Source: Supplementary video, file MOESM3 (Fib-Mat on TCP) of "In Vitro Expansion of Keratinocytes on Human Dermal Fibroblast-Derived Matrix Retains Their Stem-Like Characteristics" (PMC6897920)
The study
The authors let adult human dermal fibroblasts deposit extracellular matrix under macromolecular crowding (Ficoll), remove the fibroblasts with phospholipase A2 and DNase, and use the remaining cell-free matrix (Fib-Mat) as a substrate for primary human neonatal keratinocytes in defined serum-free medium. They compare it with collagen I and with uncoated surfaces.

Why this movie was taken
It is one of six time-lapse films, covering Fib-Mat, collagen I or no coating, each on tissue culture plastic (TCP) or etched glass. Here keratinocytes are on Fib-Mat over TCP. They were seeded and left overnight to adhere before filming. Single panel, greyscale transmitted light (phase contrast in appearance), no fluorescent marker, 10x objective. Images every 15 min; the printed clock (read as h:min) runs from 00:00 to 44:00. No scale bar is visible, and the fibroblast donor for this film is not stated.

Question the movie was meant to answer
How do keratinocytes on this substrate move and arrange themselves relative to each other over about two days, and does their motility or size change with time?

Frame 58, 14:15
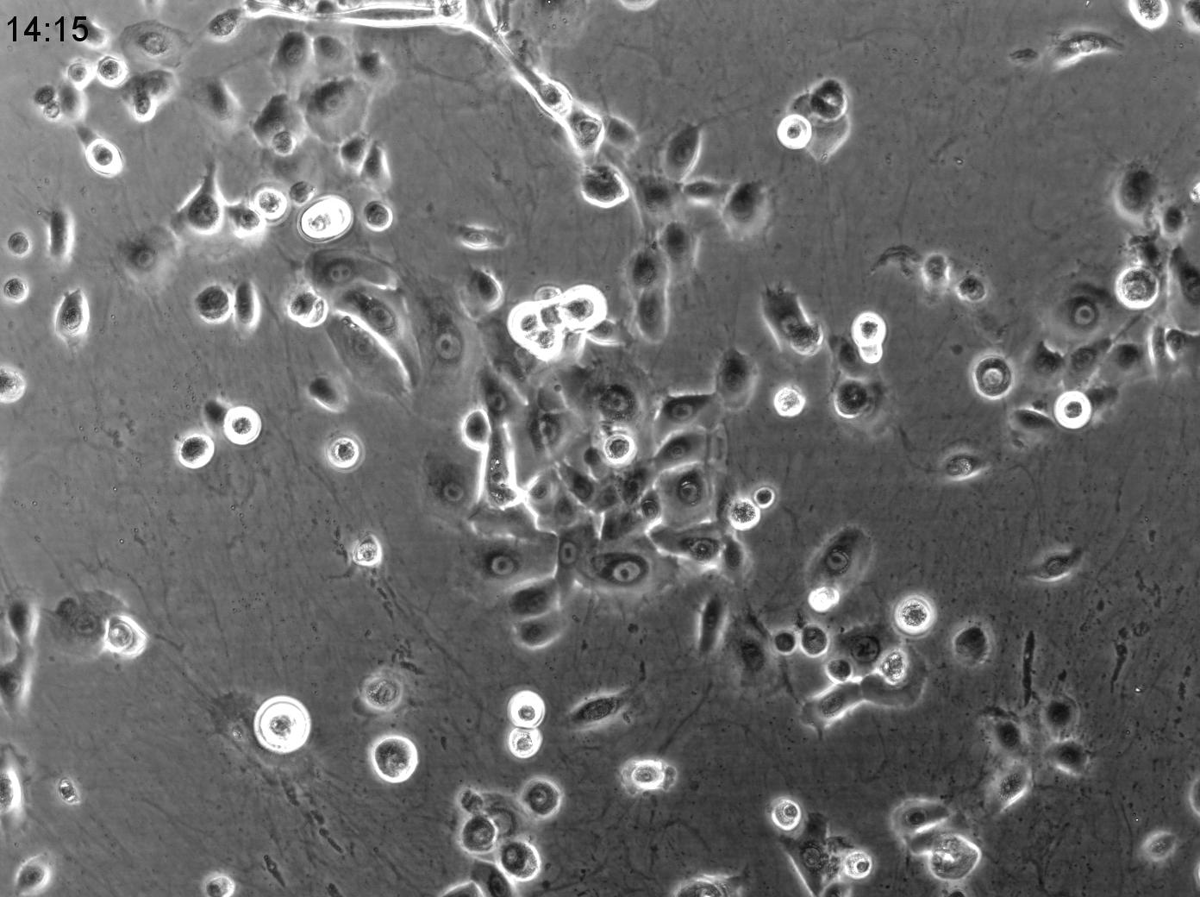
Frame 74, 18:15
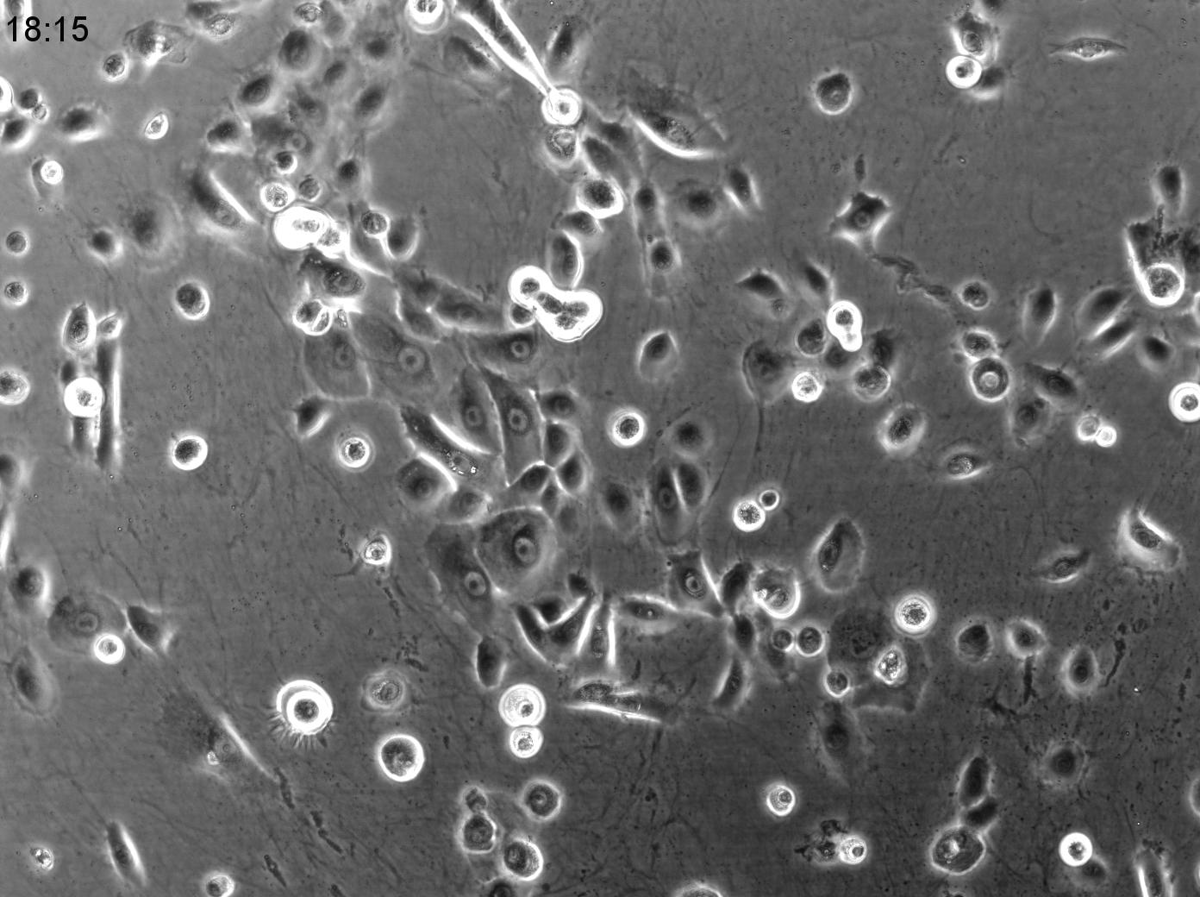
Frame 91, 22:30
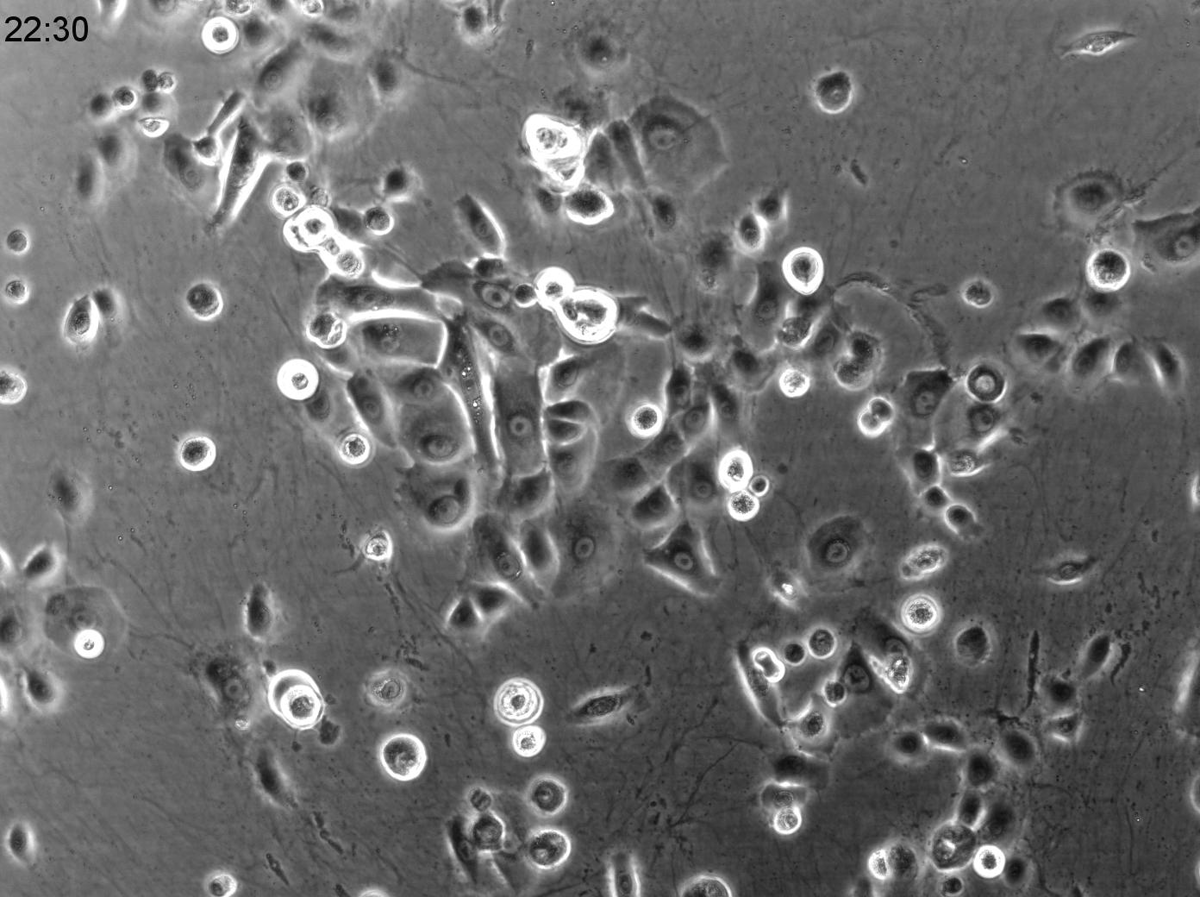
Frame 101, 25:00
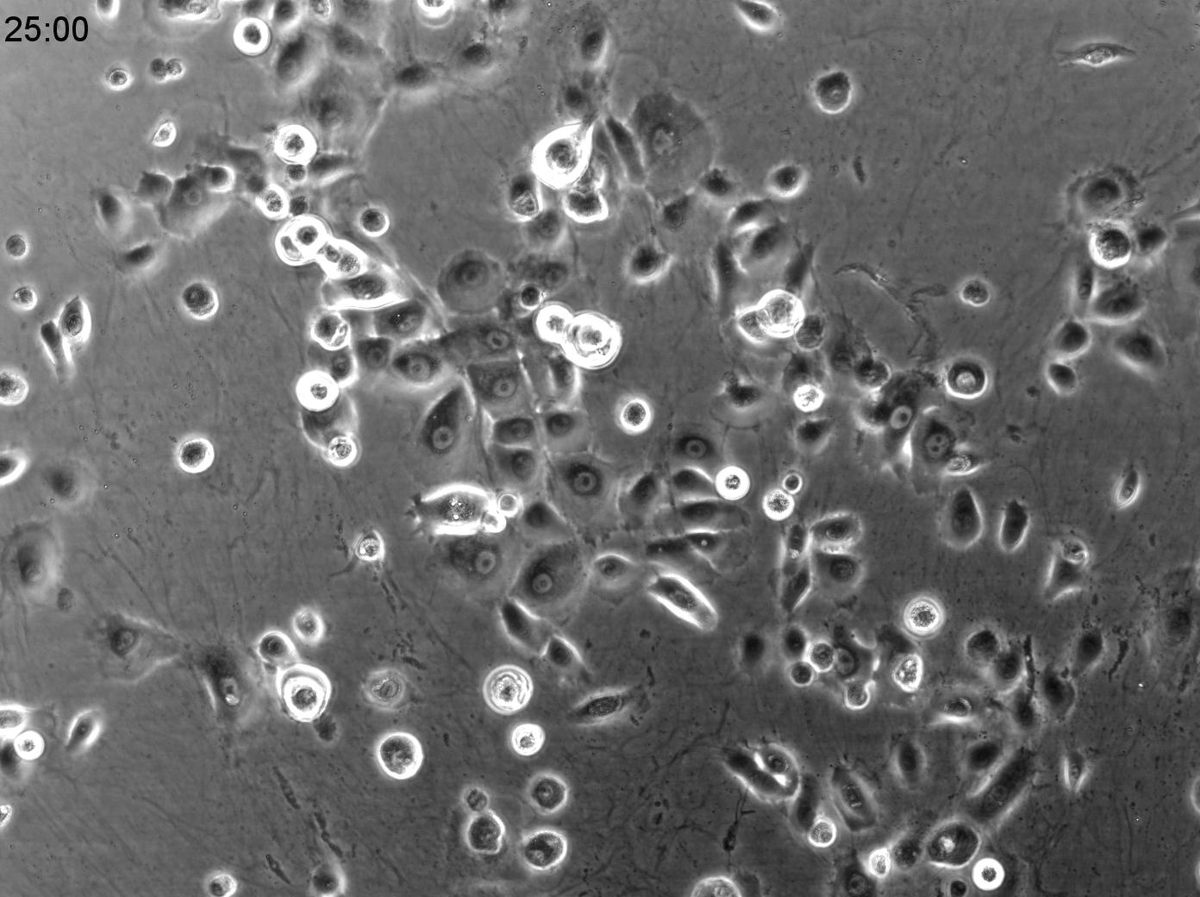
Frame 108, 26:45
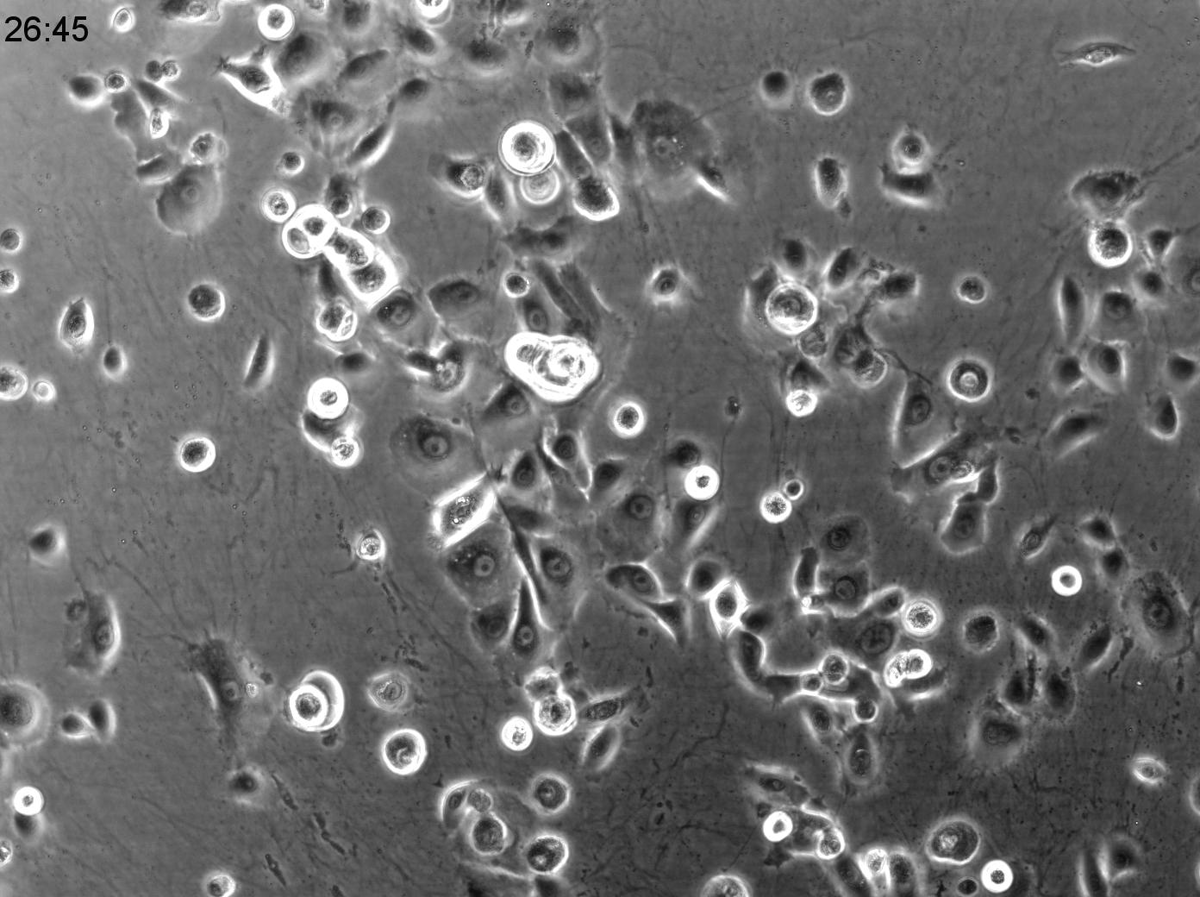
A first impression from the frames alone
Crawling-shaped keratinocytes become frozen: spindle cells keep their position and outline for about 30 h. Seen: from about 13:45 to 44:00 a small spindle near the upper-right corner shows almost the same place, orientation and outline in every sampled frame. A second spindle to the right of the lower-right cluster behaves the same way over a similar period. Earlier sampled frames show cells near these places with different positions or shapes, so both may have been motile before arresting. Neighbouring spindles of the same size keep moving, and the notes mention only one fixed spindle, next to the round doublet. Known: dying keratinocytes usually round, bleb or detach. Inference: an abrupt arrest that preserves the migrating shape suggests cornification-like death, a cell locked to the matrix, or long-lived quiescence. It would be a non-motile class distinct from both the round cells and the broad slow cells.

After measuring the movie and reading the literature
Spindle cells already still when filming began
Two spindle-shaped cells thought to freeze during the film were already in place in its first frame, and their three lasting shifts each happened while moving neighbours touched them; whether they are dead is untested.

What fails comes first. The reader proposed that two spindle-shaped cells stop crawling near 13:45 and then hold place and shape for 30 hours. No arrest was seen in either cell (0 of 2), and one of the two did not keep its place. No test of viability or cell identity is possible on this unstained film.

The upper-right cell is in the same place in frame 1 and can be followed through the film at a median correlation of 0.94, using two templates. What looked like earlier motility is mostly tilting as motile keratinocytes brush past; five such episodes largely reverse. One encounter, at frames 55-58, leaves a new angle and an altered outline, which explains the apparent arrest. Its median step is 4.6 px with something beside it and 2.2 px without (31 and 118 steps), in one cell with serially dependent steps.

The second spindle is also there at the start, and is nearly static during frames 16-99. Neighbours then touch it, one divides against it, and it is folded and carried. It is a spindle again by frame 107, is displaced once more, and from frame 116 lies still about 70 px away, turned by about 90 degrees. All three lasting relocations found in the two cells occurred during contact. Two other non-round cells were also fixed from the start, one only until about frame 105; spindles overall were not counted.

Some results speak against pure passivity. The first cell's unaided steps exceed those of fixed round cells (2.2 against 1.0-1.4 px) and reach 12 px. It creeps about 25 px partly without contact, and is tilted at frame 28 with no cell touching it. The second shifts about 10 px near frames 72-80, where contact was not checked.

Dead or inert bodies attached before filming remain the best reading, at about 55%; a living quiescent or weakly motile cell is about 35%. Both are inference. Whether they are keratinocytes or rare residual fibroblasts is open; the paper reports 99% DNA removal.

No clear fixed spindle appeared in five other films, but these were seen only as medians, and Fib-Mat on glass was unreadable. The paper says most keratinocytes on Fib-Mat stay motile; the passages read do not describe exceptions. Keratinocyte corpses in print are round, and live cornification is a rapid swelling and flattening. This is a small finding: still cells in a primary culture, some moved by neighbours.

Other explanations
(1) Living but quiescent or weakly motile cell, keratinocyte or contaminant, about 35%: fits the nucleus, the unaided creep and the outline change; weakened by B being lifted and carried and by no crawling in 44 h. (2) Arrest during the film by abrupt cornification-like death, <5%: 0 of 2 cells show a transition. Cornification before filming is not excluded. (3) Scratch, debris or imaging artefact, <5%: nucleus-like outline, bending, motion relative to matrix; stage shift only -2 to 5 px. (4) Cells replacing one another, <5%: B's hand-over at f100-106 rests on eye-tracking.
Identity is separate and cannot be told: seeded keratinocyte or residual fibroblast. The paper reports 99% DNA removal and no residual phalloidin staining, against but not excluding rare fibroblasts. No clear spindle in the collagen or uncoated TCP films would fit either.

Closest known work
Nearest opened: PMC2939051 (passages): about 20% of cells at the senescence plateau of keratinocyte cultures are dying cells or corpses, round with a damaged central nucleus; here the bodies are spindle-shaped and death is unproven. PMC7099034 (passages): live cornification in a 3D model; vesicles stop, cells swell and flatten within about 20 min, DNA leaks; here 2D and no transition seen. PMC6897920 (source, passages): majority motile, nothing found on fixed spindles. PMC6904747 (abstract only): locomotion as a keratinocyte stem-cell mark. Left as new: only that fixed cells here are spindle-shaped and get moved by neighbours, 2 cells in 1 film. Five searches found no paper on this; that is a limited search.

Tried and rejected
Arrest during the film: tested, rejected in 2 of 2 cells. First template tracking lost both cells; replaced by masked rotating templates. First B-post template was centred on the wrong pixel (NCC 0.61), redone (0.98). One motile control was empty background, another unchecked by eye. Medians of Fib-Mat on glass could not isolate fixed spindles. The contact test is one cell with a ring-brightness proxy; steps are serially dependent, so p is too small; the template switch near f57 may inflate a step, and poorly matched frames, several in contact, were excluded. My earlier wording that almost every large move follows contact was withdrawn: large steps were not counted, and some reach 12 px with an empty ring.

